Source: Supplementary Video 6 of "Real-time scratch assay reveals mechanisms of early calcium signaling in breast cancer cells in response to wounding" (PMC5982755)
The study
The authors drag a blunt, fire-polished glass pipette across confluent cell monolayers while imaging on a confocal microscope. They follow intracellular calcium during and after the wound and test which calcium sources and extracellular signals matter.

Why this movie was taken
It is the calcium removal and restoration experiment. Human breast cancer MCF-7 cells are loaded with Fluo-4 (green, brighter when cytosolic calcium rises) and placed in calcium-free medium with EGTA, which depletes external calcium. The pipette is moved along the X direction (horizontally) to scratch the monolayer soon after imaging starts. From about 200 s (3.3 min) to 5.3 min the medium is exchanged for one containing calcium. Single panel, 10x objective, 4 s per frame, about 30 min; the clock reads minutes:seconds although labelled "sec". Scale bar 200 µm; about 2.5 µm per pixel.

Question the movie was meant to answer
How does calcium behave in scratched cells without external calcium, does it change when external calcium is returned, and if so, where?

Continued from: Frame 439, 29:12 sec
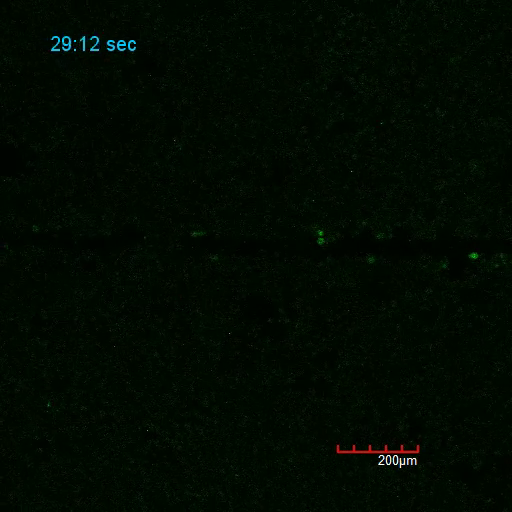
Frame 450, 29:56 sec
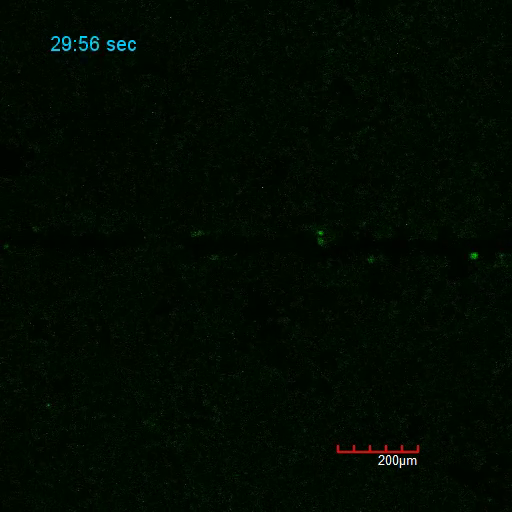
Calcium control at the wound edge changes only in its fainter cells over these 44 s: the same few cells still hold it high, and the rest of the sheet stays at its low, even level. The brightest edge cell and the two similarly bright cells across the gap keep their Fluo-4 signal, so entry or leak probably still balances removal in them. Among the faint margin cells, one near the brightest cell fades to near background by the end while another farther along brightens modestly, and no wave follows.

Taken together, the movie suggests two calcium responses. Without external calcium, the scratch still raised calcium across hundreds of micrometres, probably by ER release driven by a diffusing messenger such as ATP; in the study's companion movies, thapsigargin, apyrase or a P2Y2 antagonist keeps the rise within roughly 110 µm of the wound. Restored calcium then raised it slightly everywhere and strongly in edge cells, pointing to a local entry route, by channels or damaged membrane. Telling those apart would need channel blockers or a membrane-impermeant dye. The gap has not visibly narrowed.

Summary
MCF-7 cells keep cytosolic calcium low with pumps and can raise it by ER release or by entry. At 00:00, in calcium-free EGTA medium, the sheet is at rest apart from a small cluster on the wound line. The scratch then starts a calcium wave on both sides, about 90 µm per side at first, 280 µm by 00:16 and 500-570 µm by 00:48, slowing throughout. With external calcium chelated, the source is probably the ER, released by a diffusing messenger such as ATP.

Calcium falls first beside the wound and later farther out (01:04-02:36), reaching near background across the sheet by 03:52. During the switch to calcium medium, from about 04:16, the whole sheet rises slightly and evenly, and cells along both margins flare, nearly twenty by 05:04, without a second wave. The edge is still raised at 06:24, and most of its cells then decline. A few keep gaining and losing raised calcium individually until 29:56, while the sheet keeps most of its small rise. The wound does not clearly narrow.

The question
The movie answers where and when clearly, and mechanism only partly. Without external calcium, the scratch still raises calcium across hundreds of micrometres (00:04-01:20), and it then falls with no sustained rise at the edge (01:48-03:52). When calcium is returned it rises in two ways: by about 7% of the wave's peak across the sheet (04:16-05:20), and strongly in cells within about 45 µm of the margins (04:28-06:24), some of which remain or become high later (14:00, 29:56). External calcium is therefore needed for the sustained edge signal but not for the wave.

The study's other movies agree. Without restoration the edge stays dark to the end of that recording (about 6.6 min). With thapsigargin, apyrase or a P2Y2 antagonist the far wave is lost but edge cells still stay raised, and they also do so in the ordinary scratch movie. Edge entry thus needs neither the wave nor a medium exchange. This movie cannot separate channels from membrane leaks, and without an unwounded exchange control, the small sheet-wide rise could partly reflect the exchange itself.

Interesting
1. The front's distance squared grows roughly in proportion to time from 00:04 to 00:48, and isolated cells fire across gaps. The front ends up farthest at the end of the wound the pipette reached last, so a head start does not explain its shape. This could mean a diffusing extracellular messenger with little relay, released more strongly there. Moderately sure. Test: timed apyrase, gap-junction blockers, an ATP sensor, and flow across the wound.

2. Cells that took part in the wave show only a small, lasting, sheet-wide rise at restoration, to slightly above the level before the scratch. It could be modest store-operated entry, which is small in MCF-7 cells (PMC10971901), or resting influx returning after EGTA. Sure of the rise, unsure of its cause. Test: an unwounded exchange control, an ER calcium sensor, and ratiometric imaging with Orai inhibitors.

3. Single edge cells rise or fall over minutes, even more than twenty minutes after restoration. One long-bright cell ends as dark as the empty gap (about 23:28), so fading can mean lost dye as well as recovery. They could be failing to keep their membranes sealed, opening channels intermittently or dying. Sure of the fluctuation, unsure of its cause. Test: propidium iodide during imaging, channel blockers, and following the same cells for hours to score death or migration.

